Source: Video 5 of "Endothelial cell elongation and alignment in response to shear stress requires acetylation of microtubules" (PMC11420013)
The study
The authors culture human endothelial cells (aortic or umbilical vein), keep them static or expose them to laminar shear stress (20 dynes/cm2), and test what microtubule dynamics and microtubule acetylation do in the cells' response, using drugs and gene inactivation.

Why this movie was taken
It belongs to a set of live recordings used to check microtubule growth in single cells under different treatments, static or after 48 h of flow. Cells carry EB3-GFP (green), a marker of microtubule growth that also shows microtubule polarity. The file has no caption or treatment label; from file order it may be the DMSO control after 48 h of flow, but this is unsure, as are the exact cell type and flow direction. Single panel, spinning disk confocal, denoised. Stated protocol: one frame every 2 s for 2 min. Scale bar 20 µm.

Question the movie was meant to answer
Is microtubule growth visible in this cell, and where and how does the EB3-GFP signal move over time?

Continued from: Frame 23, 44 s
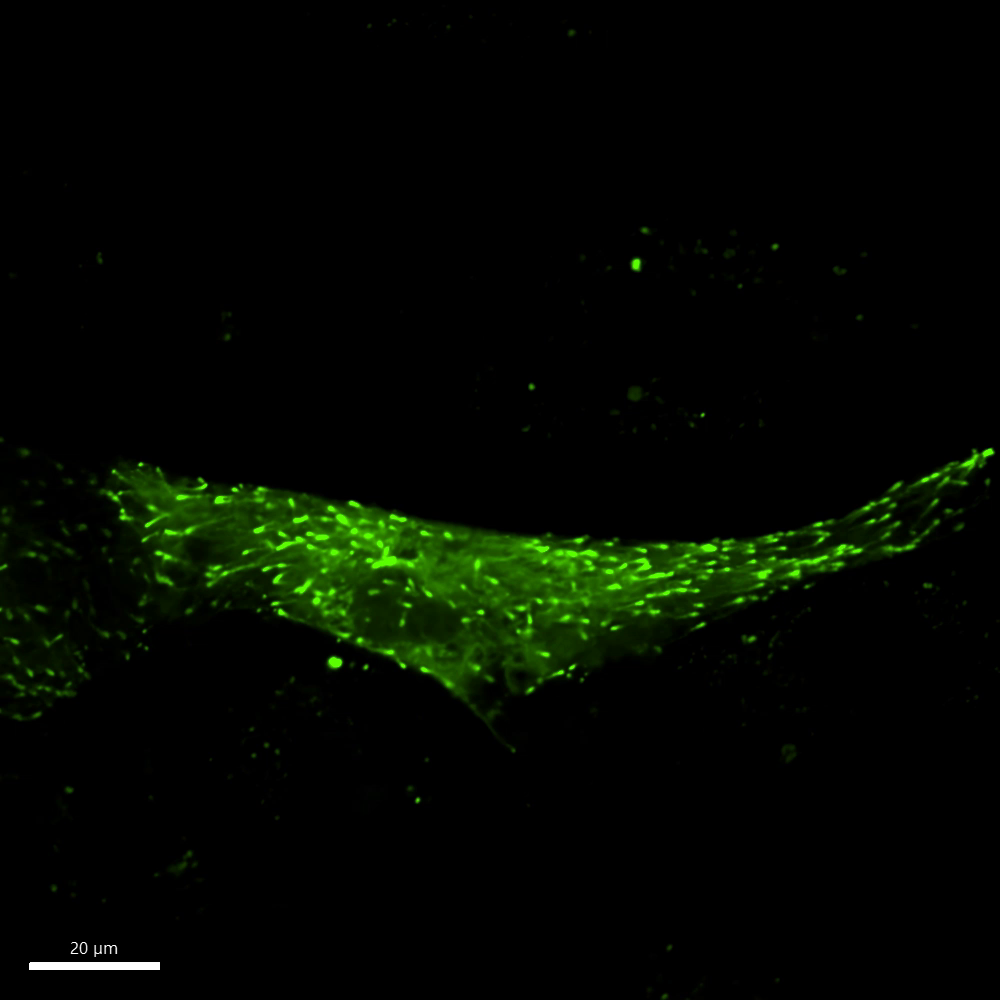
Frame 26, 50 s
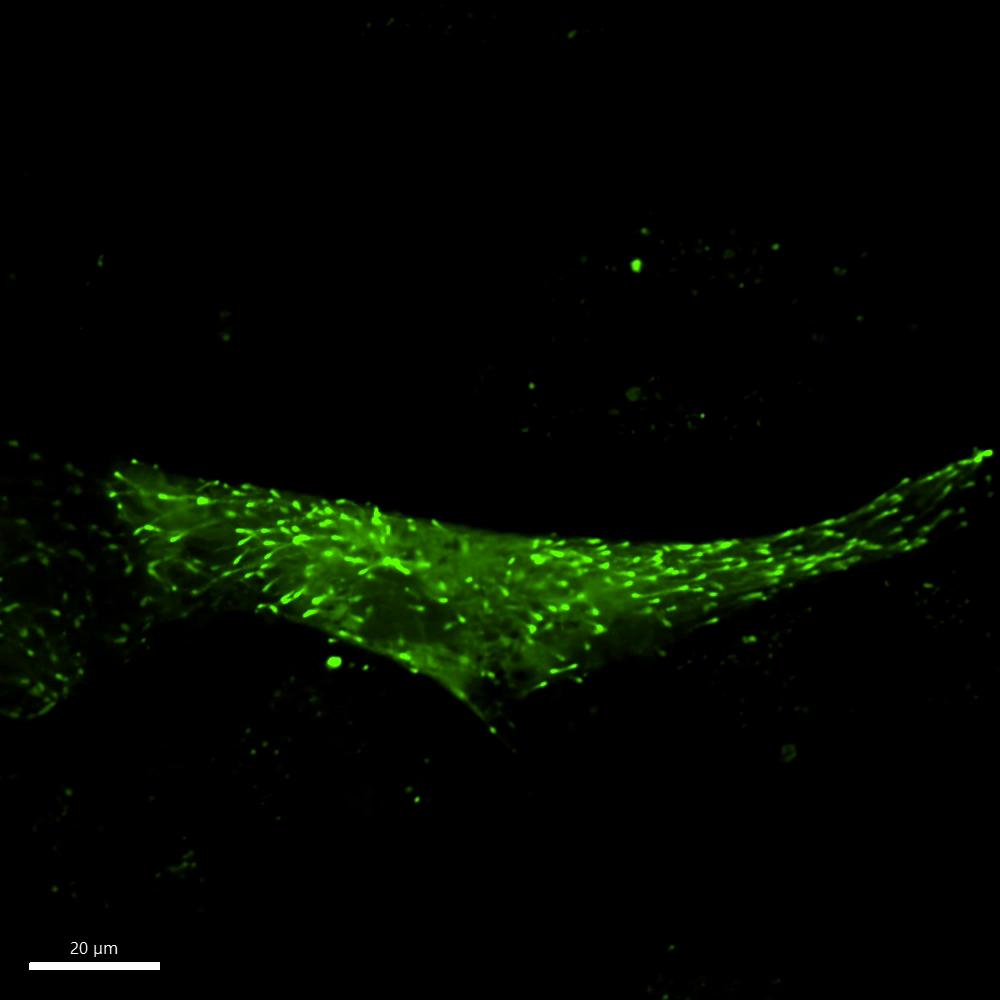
The perinuclear focus sends another group of microtubules toward the nearby upper margin. Comets that formed a spur at 44 s stretch into a short column by 46 s, and a cluster stands near the margin by 50 s, while the focus itself stays put. Covering the whole distance of 3–4 µm in 6 s would be fast for this cell, so some of the cluster probably started closer to the margin. It resembles the outer clump seen at 26 s, which supports reading that clump as departing plus ends rather than a second nucleation site. A fan of comets also still leads toward the blunt end.

Most comets have left the nuclear area by 50 s, but one keeps crossing it toward the arm, about 2 µm in 6 s. The others have probably passed its edge, stopped growing or left focus.

Along the lower edge, comets on the arm side of the process move about 2–3 µm toward the arm, while one that has followed the edge beneath the nucleus advances about 2.5 µm into the base of the process. Farther out in the process, the tip spot dims while a new midway spot appears at 48 s and brightens without clearly advancing, so growth toward the tip remains unproven.

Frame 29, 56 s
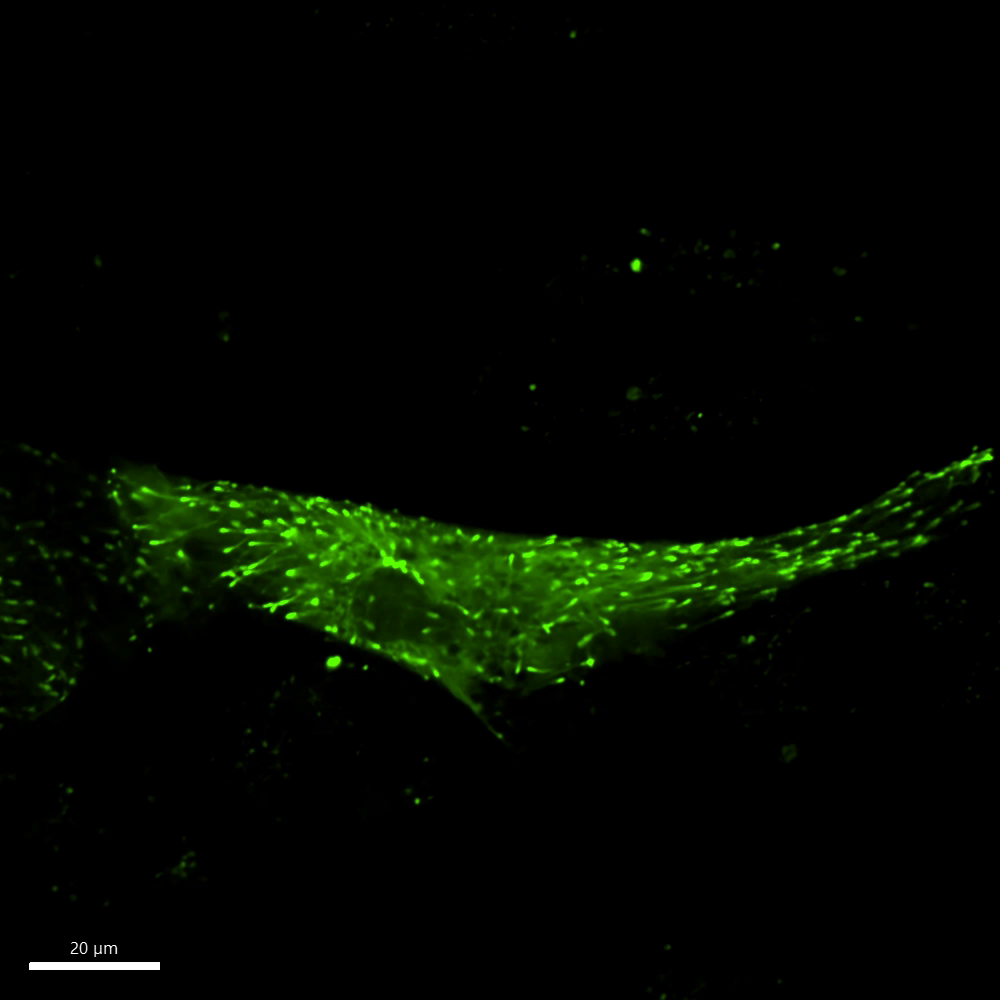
Microtubule growth in the short process now has its first good evidence. The midway EB3 spot that was stationary at 48–50 s advances step by step toward the process tip, covering about 1.5 µm in 6 s (roughly 0.25 µm/s) with a faint trail behind it. That is probably a slow plus end in a narrow space, although a small protein-rich particle carried outward is not ruled out.

On the arm side of the process, a lower-edge comet moves about 2 µm toward the arm, and a second comet turns down toward the edge and meets it by 56 s. Just inside the margin a third grows the opposite way, toward the process, by about 3 µm in 6 s (0.5–0.6 µm/s). The margin thus gathers growing ends of both polarities.

The plus ends sent to the upper margin disperse by 54–56 s, while the perinuclear focus stays bright and in place. This fits departing microtubules and a persistent nucleation site. The nucleus is again sharply outlined, so focus may have shifted slightly.

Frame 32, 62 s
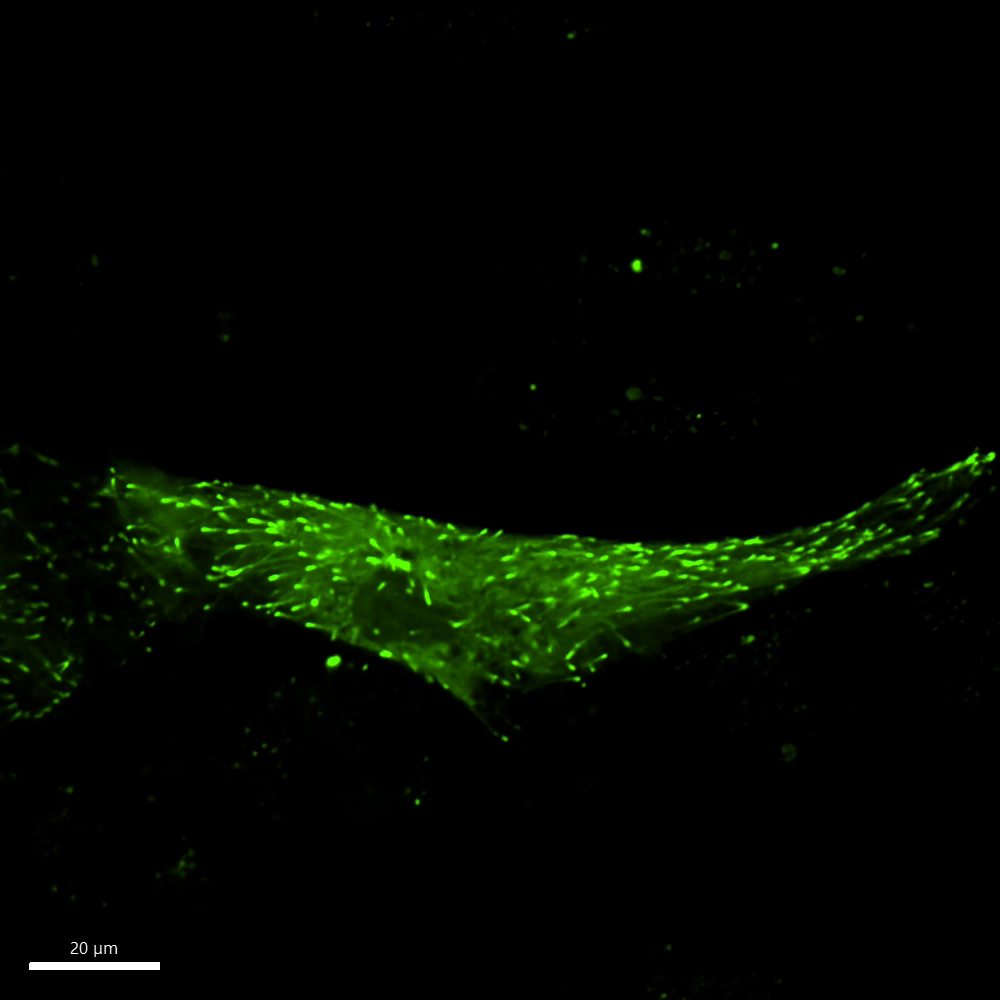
The perinuclear focus keeps sending out growing microtubules, and one departure can now be followed. A comet on the arm side of the focus lengthens and curves down across the nuclear area, its tip advancing about 3–3.5 µm in 6 s (0.5–0.6 µm/s) while the focus stays put. By 62 s the bar has opened into short comets pointing several ways. That aster-like pattern strengthens the centrosome reading, though a nearby Golgi contribution remains possible.

Not every microtubule grows away from it. Two small comets over the nucleus move inward, one up its blunt-end side toward the focus and one along its lower part toward the blunt end (0.3–0.4 µm/s). Toward the blunt end itself, the flank comets advance about 2.5–3 µm, so outward growth has not slowed after a minute.

At the lower edge on the arm side of the process, the two comets that met at 56 s form a brief cross and then spread apart, one apparently continuing armward. That looks more like crossing than lasting capture into a bundle.

In the short process, the comet that started midway at 48 s keeps going, but slower: about 1 µm in 6 s, as the older tip spot ahead of it fades. A faint side strand reappears. Slow but sustained growth there is now better supported.

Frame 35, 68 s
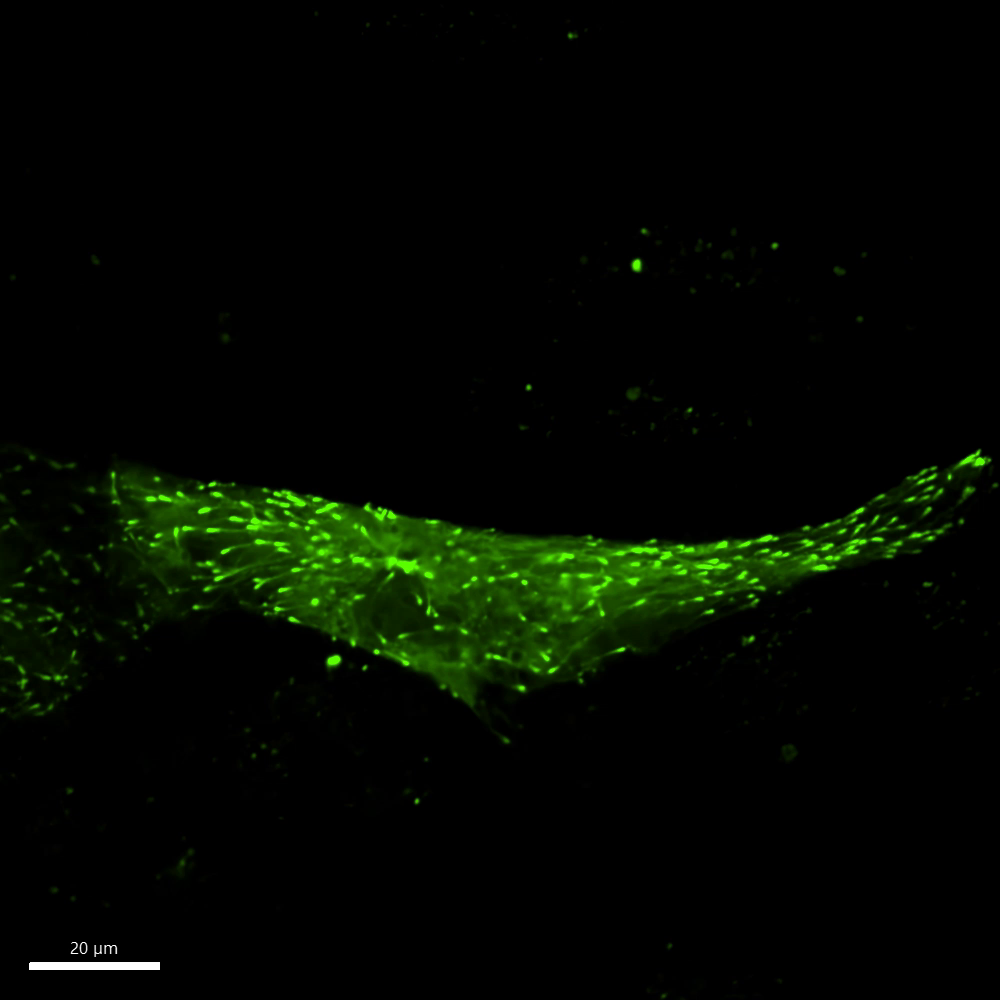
Microtubules over the nucleus now grow both away from and toward the perinuclear focus. On its arm side, the comet curving down from the focus splits into two heads by 68 s, so it was at least two plus ends; the leading one advances about 2 µm in 6 s (0.3 µm/s), and a third follows. On its blunt-end side, a comet with its tail trailing away climbs about 2 µm to reach the focus, and a third, near the lower nuclear border, keeps growing toward the blunt end. At 66–68 s another enters from the arm side, also heading inward. The arm-side part of the nucleus has become hazier, so a change in focus or overlying cytoplasm may decide which of these paths are visible.

By 66–68 s, several short comets gather at the upper margin next to the focus, as they did around 26 s and 50 s. This supports repeated departures from a persistent nucleation site, although three occasions do not show a rhythm.

At the lower edge on the arm side, a comet with a long trailing tail moves about 2.5 µm toward the arm (0.4–0.5 µm/s), while another long-tailed comet grows down toward the process. Polarity along that flank is mixed.

In the short process, the midway comet briefly looks double at 64 s and gains less than 0.5 µm, so its microtubule is nearly paused.

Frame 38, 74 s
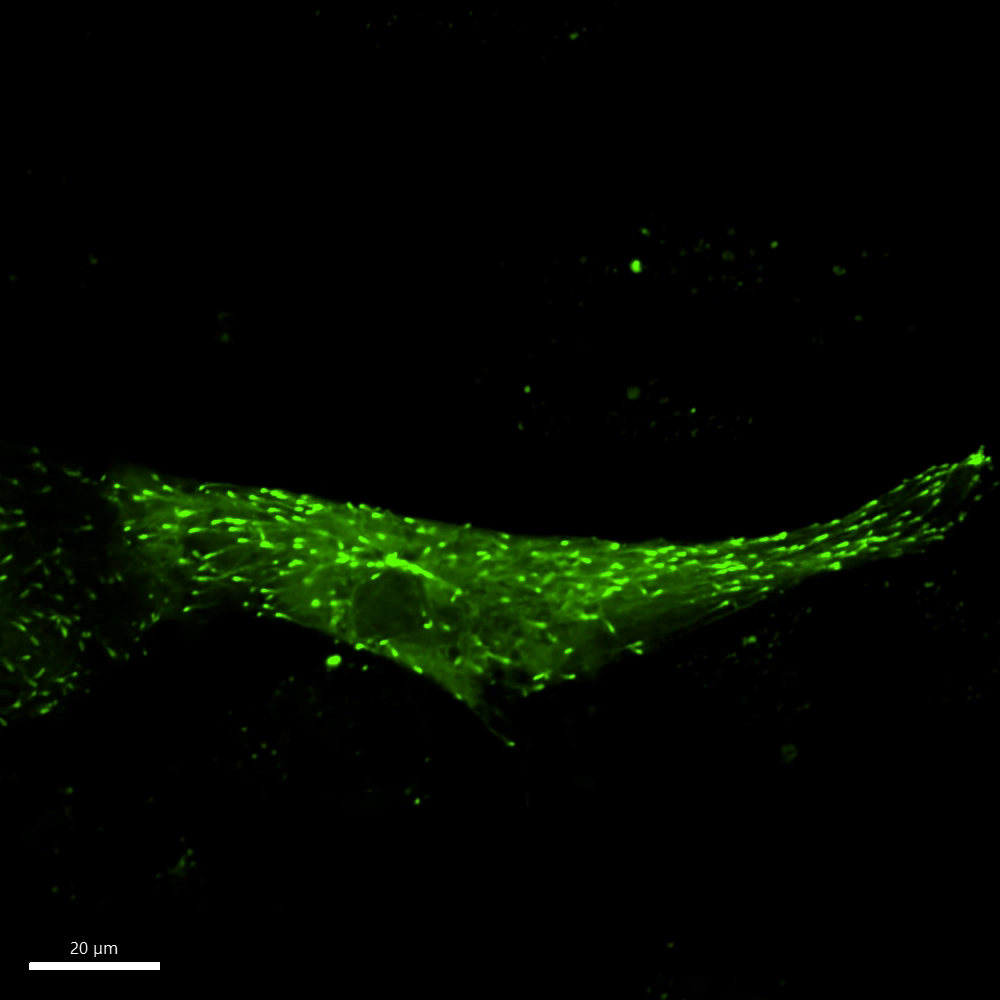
The perinuclear focus is now sending plus ends toward the arm. Its compact cluster draws out by 74 s into a streak about 5 µm or more long, running over the top of the nucleus and ending in separate comets, while its origin stays put. Several microtubules probably leave the centrosome along a similar path, though overlapping comets prevent separate counts. The earlier cluster at the upper margin has dispersed.

Down the arm-side border of the darkest nuclear area, three plus ends now share nearly one path. The leader gains about 2.5 µm in 6 s (0.4 µm/s) and moves on toward the arm, the last gains about 2 µm, and the middle one nearly stops and fades. The inward-growing comet from the arm side meets them there by 74 s, so this spot is a crossing of opposite polarities. Lower-edge comets keep growing armward at about 0.4–0.5 µm/s.

In the short process, the comet that started midway advances in small, consistent steps, about 1 µm in 6 s, while a nearby stationary particle stays fixed. It has now covered about 3.5 µm since 50 s (0.15 µm/s) through a process that EB3 had already filled to its tip, which favours slow polymerization over advance of the protrusion itself.

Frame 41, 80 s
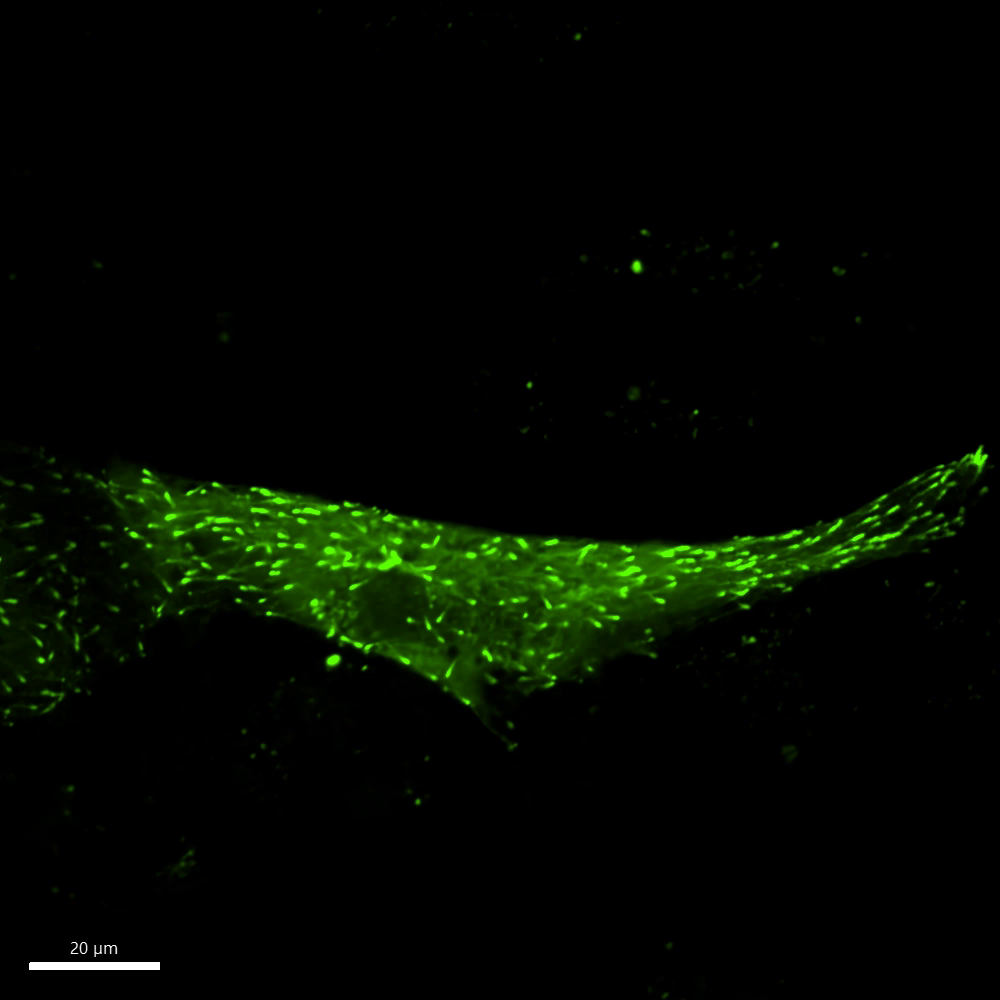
The perinuclear focus stays put while the growing ends that made its armward streak disperse. By 76–80 s the streak breaks into short comets pointing toward the arm, leaving a bright cluster with short spurs, as expected when EB3 moves away with departing plus ends and new ones replace them.

Growth continues around the nucleus. On its arm side, comets slant down toward the lower edge and process base, while the inward-growing one separates from them and moves about 2.5–3 µm over the nucleus toward the blunt end (0.4–0.5 µm/s). On the blunt-end side, small comets gather beside the stationary round spot and some head for the lower margin, probably steered around the nucleus.

At the arm tip, the compact EB3 clump resolves into a fan of short streaks by 80 s, supporting the idea that several plus ends converge there.

In the short process, the slow comet reaches the tip region and gains only about 0.5 µm; a side spot visible by 78 s does not clearly advance. A comet at its base moves about 1.5 µm (roughly 0.2–0.3 µm/s), slower than most measured elsewhere in the cell.

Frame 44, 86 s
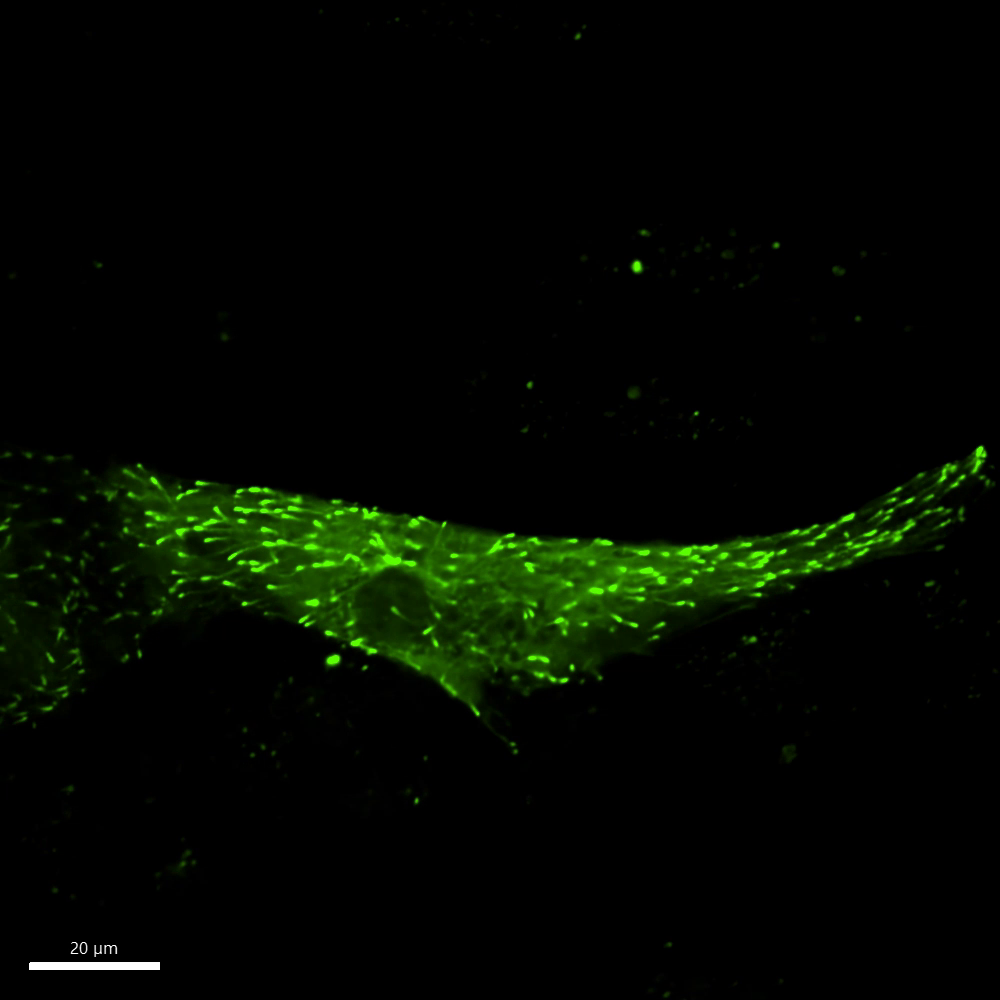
The microtubule growing inward over the nucleus is now unmistakable. Its comet, which entered from the arm side, advances toward the blunt end by about 2.5–3 µm in 6 s (0.4–0.5 µm/s), its tail trailing back toward the arm. The microtubule may have bent around farther out in the arm or started at a non-centrosomal site, so mostly plus-ends-out still holds, but not everywhere.

The perinuclear focus stays put and extends fresh spurs toward the upper margin by 86 s. Near that margin, a comet advances about 2.5 µm by 84 s and then stops at the edge, as expected for a plus end pausing against the cortex.

The short process now gives its best evidence of growth: the comet at its base moves about 2 µm into it (0.3–0.4 µm/s), faster than at 80 s, with a clear trailing tail. Farther out, the signal at the tip resolves into two spots by 84 s. The inner one stays put while the outer one gains less than 1 µm, so an older plus end may have stopped just short of the tip.

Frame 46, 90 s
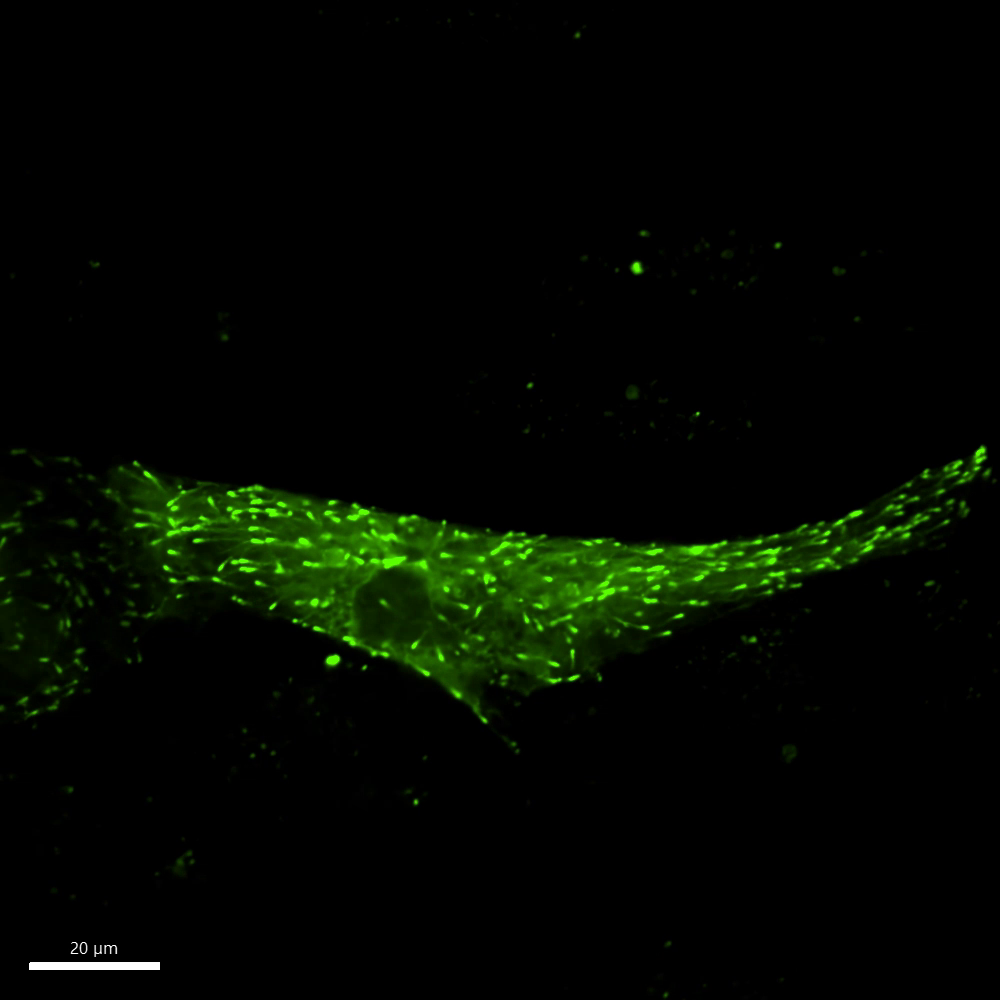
The microtubule growing against the main outward pattern keeps going: its comet crosses another 2–2.5 µm of the nuclear area in 4 s (0.5–0.6 µm/s), with the tail still trailing toward the arm. That makes its reversed polarity secure, though its origin remains unknown. The comet is smaller and dimmer by 90 s, so its EB3-rich cap may be shrinking or the tip may be leaving focus.

The perinuclear focus loses its spurs toward the upper margin and returns to a compact bar, again fitting plus ends that depart while the probable centrosome stays put. Near that margin, an EB3-marked end beside the focus holds its position against the edge, which supports pausing at the cortex.

In the short process, the comet at the base advances a further 1.5–2 µm outward (about 0.4–0.5 µm/s), so a microtubule is growing into it. The tip spots barely move, so growth at the base and the slow tip signal are probably separate events.

